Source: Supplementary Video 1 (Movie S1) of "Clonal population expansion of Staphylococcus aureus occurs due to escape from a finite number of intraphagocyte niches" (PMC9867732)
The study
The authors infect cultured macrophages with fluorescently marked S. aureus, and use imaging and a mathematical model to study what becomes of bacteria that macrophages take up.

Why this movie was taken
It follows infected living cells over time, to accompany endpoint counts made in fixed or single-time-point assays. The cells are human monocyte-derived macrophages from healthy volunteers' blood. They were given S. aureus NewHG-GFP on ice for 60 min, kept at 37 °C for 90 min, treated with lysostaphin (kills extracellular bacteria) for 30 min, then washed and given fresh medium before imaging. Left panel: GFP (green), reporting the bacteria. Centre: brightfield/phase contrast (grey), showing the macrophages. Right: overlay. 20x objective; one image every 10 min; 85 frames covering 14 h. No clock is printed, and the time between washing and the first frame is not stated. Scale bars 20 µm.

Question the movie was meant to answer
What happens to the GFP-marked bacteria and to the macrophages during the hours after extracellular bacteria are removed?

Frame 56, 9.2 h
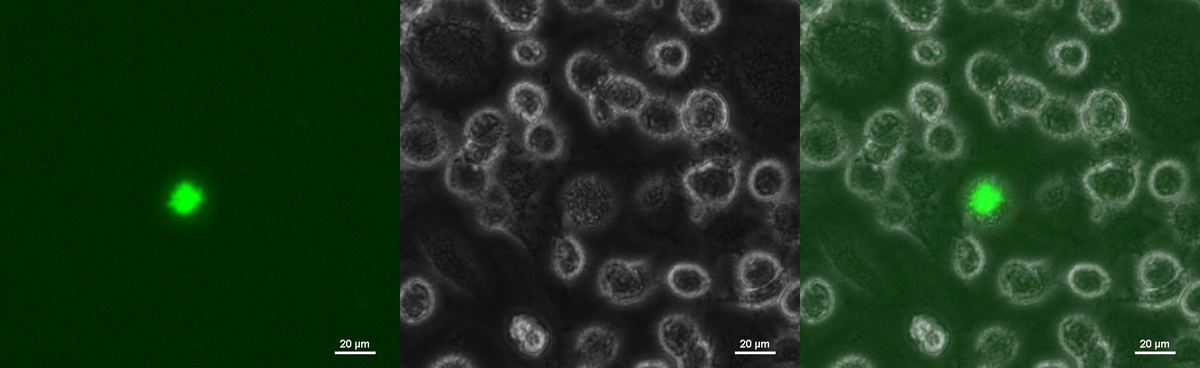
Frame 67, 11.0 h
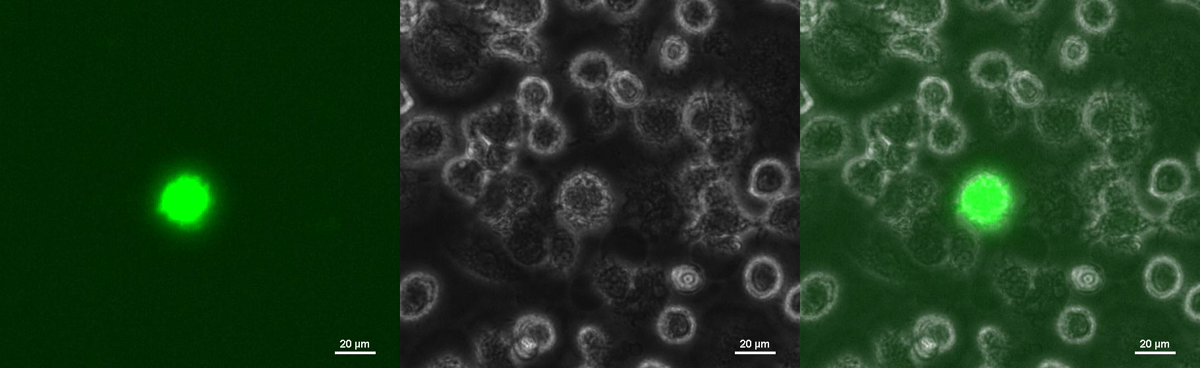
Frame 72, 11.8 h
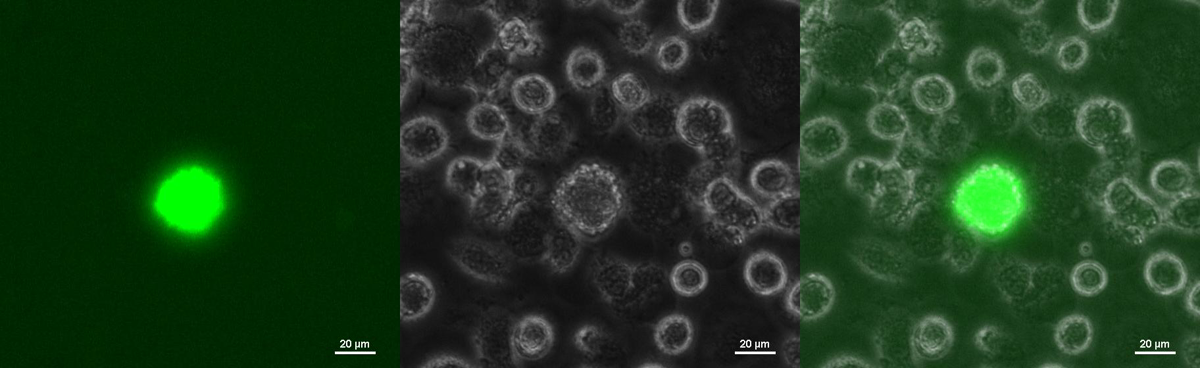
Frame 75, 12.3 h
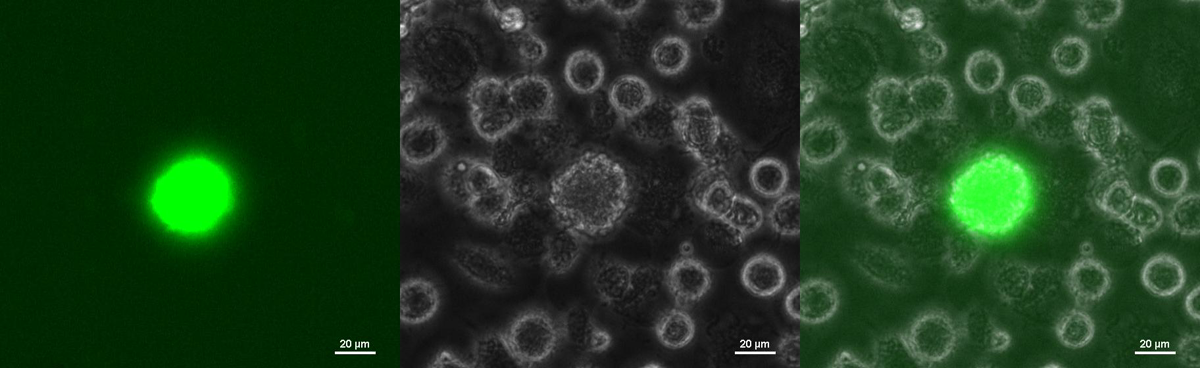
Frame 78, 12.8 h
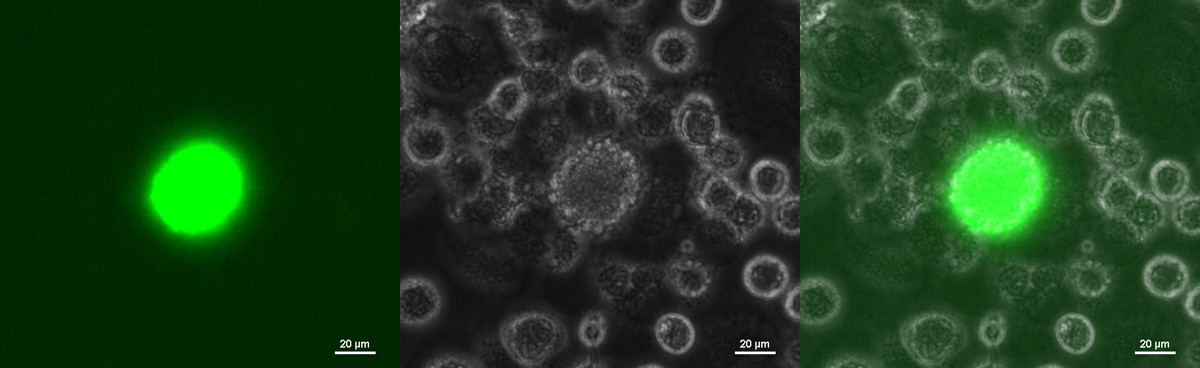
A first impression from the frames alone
Bystander failure seems to come in two waves separated by about three hours. Seen in the notes and sheets: three macrophages within about 50 µm balloon and stop moving at 9.5–9.8 h, within an hour of the host's probable lysis. Others keep moving and changing shape until about 12.7 h, then most cells near the colony lose their rims within about an hour. In the gap the GFP mass more than doubles in diameter, so a volume increase of more than tenfold is likely if it is roughly spherical. Steady toxin release in proportion to biomass would predict a steadily widening zone of death. Inference: the first wave may come from a burst of toxin or host contents released at lysis, and the second from density-dependent toxin production or exhausted medium. In other work agr quorum sensing raises S. aureus toxin output at high density; nothing here reports it.

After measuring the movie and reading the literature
Neighbour macrophages die mostly outward, timing unclear
After one macrophage packed with Staphylococcus aureus stops moving, its neighbours fail over about 4.5 hours, roughly from the centre outward, and 9 of 28 scored cells fail inside the proposed three-hour pause, although a shorter slow period is possible.

Tests that would decide the cause could not be run: there is no death dye, mutant, medium exchange, uninfected field or second movie. Timing in one field is all that can be judged.

The movie shows one macrophage filling with GFP-marked S. aureus; its texture becomes static at about 8.7 h. Two neighbours without visible GFP then put out clear blebs at 9.5 h and a third at 9.8 h, and stay fixed. That early event is real. So is the late one: 16 of 28 scored failures fall at 12.5-14 h, many with the same blebs.

The three-hour silence between them is not supported. Nine of 28 cells fail, by midpoint, between 9.8 and 12.7 h. Over all cells the longest gap is about 1.1 h (0.7-1.6 h), with 0.5 h firmly bounded. This has a serious weakness. Only four of the nine are timed within two frames, and keeping just the 22 well-timed cells leaves a gap of 2.25 h. An automatic measure of bright rims is flat until frame 73, though it also hardly sees the early event. My first freeze map favoured late times and cannot prove continuity. A slower middle period is therefore possible, and the first reader's refutation test is only partly met.

The outward order is firmer. Time of failure follows distance from the host (rho 0.82 in 28 cells; 0.80 without the hazy last frames; 0.63 within 62 µm), and rims disappear ring by ring after frame 73. The early seven show no such order.

The simplest reading is a spreading zone of bystander failure with unequal susceptibility and an uneven pace. A burst followed by a front remains a fair rival. Nominal colony volume rises about 20-fold over frames 59-77, inflated by saturation, while the reach of failure only about doubles; a simple proportional-release threshold fits badly. Toxin, quorum sensing and exhausted medium are all untested, though distant rims lasting until the end argue against exhausted medium alone.

The source paper's text, four figures and supplement text mention only lysis of the host. The same sequence of egress, outside growth and bystander caspase signal is already described in primary human macrophages (PMC12333996). What remains new is a per-cell time-distance census in a single field.

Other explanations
1. Two phases, an early burst near the host then a later outward front, whether or not two agents act: about 25%. For: well-timed gap 2.25 h; flat rims until frame 73; early group unordered; a gap of at least 1.1 h after five deaths in 1.4% of simulations under one exponential rate. Against: that test was chosen after seeing the data; early excess alone P=0.14; 9 of 28 cells fall inside the claimed gap; morphology is the same. The proposed agents (lysis burst, quorum-controlled toxin) are untested.
2. Exhausted medium or phototoxicity as main cause: about 10%. For: no uninfected control; late losses reach about 95 µm. Against: outward order, and bright rims in the 85-115 µm ring stay at 7-9% until frame 82.
3. Focus or haze artefact as main cause: under 5%; order persists in the 24 cells failing by frame 81 (rho 0.80).
Host-programmed lytic death of neighbours is compatible with any of the first two and cannot be distinguished without markers.

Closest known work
Nearest: PMC12333996 (passages opened): S. aureus JE2 in primary human macrophages replicates from about 8 h, leaves, grows outside, with caspase-3/7 signal at about 11 h and shortly thereafter in uninfected bystanders. Same sequence; differs in strain and dye, and no per-cell time-distance census in the passages read. Left as new here: only that census in one field.
PMC2169301 (passages opened): S. aureus Newman in human macrophages; growth in the medium precedes macrophage membrane damage; days-long delay, bulk readout.
PMC4466499 (passages opened): LukAB causes necrosis of human monocytes; a possible agent, no spatial spread.
PMC3257306 (passages opened): Newman microcolonies in gel, neutrophil lysis after contact; different cell and range.
PMC8548510 (not opened, abstract): envelope-held LukAB kills immune cells.

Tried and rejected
Lag-10-min correlation: halos dominate. Lag-30-min band-passed correlation: finds the visible early deaths (S, N static from about 59) but flags stationary live cells. First freeze map: late-time bias from short windows, so its 'continuous' histogram is not used as proof. Fixed-window map: about 3,000 newly frozen pixels per half hour from frame 56 to 73 with no gap, and median distance rising from 34 to 65 µm, but 90th percentiles near 100 µm show contamination; not decisive. Bright-rim fraction: shows the late front, insensitive to early cluster. Distance to colony edge: weaker predictor. Crowded upper-left cells could not be scored singly through the lull. Before frame 54 only sampled frames were viewed; no earlier bleb cluster was evident.

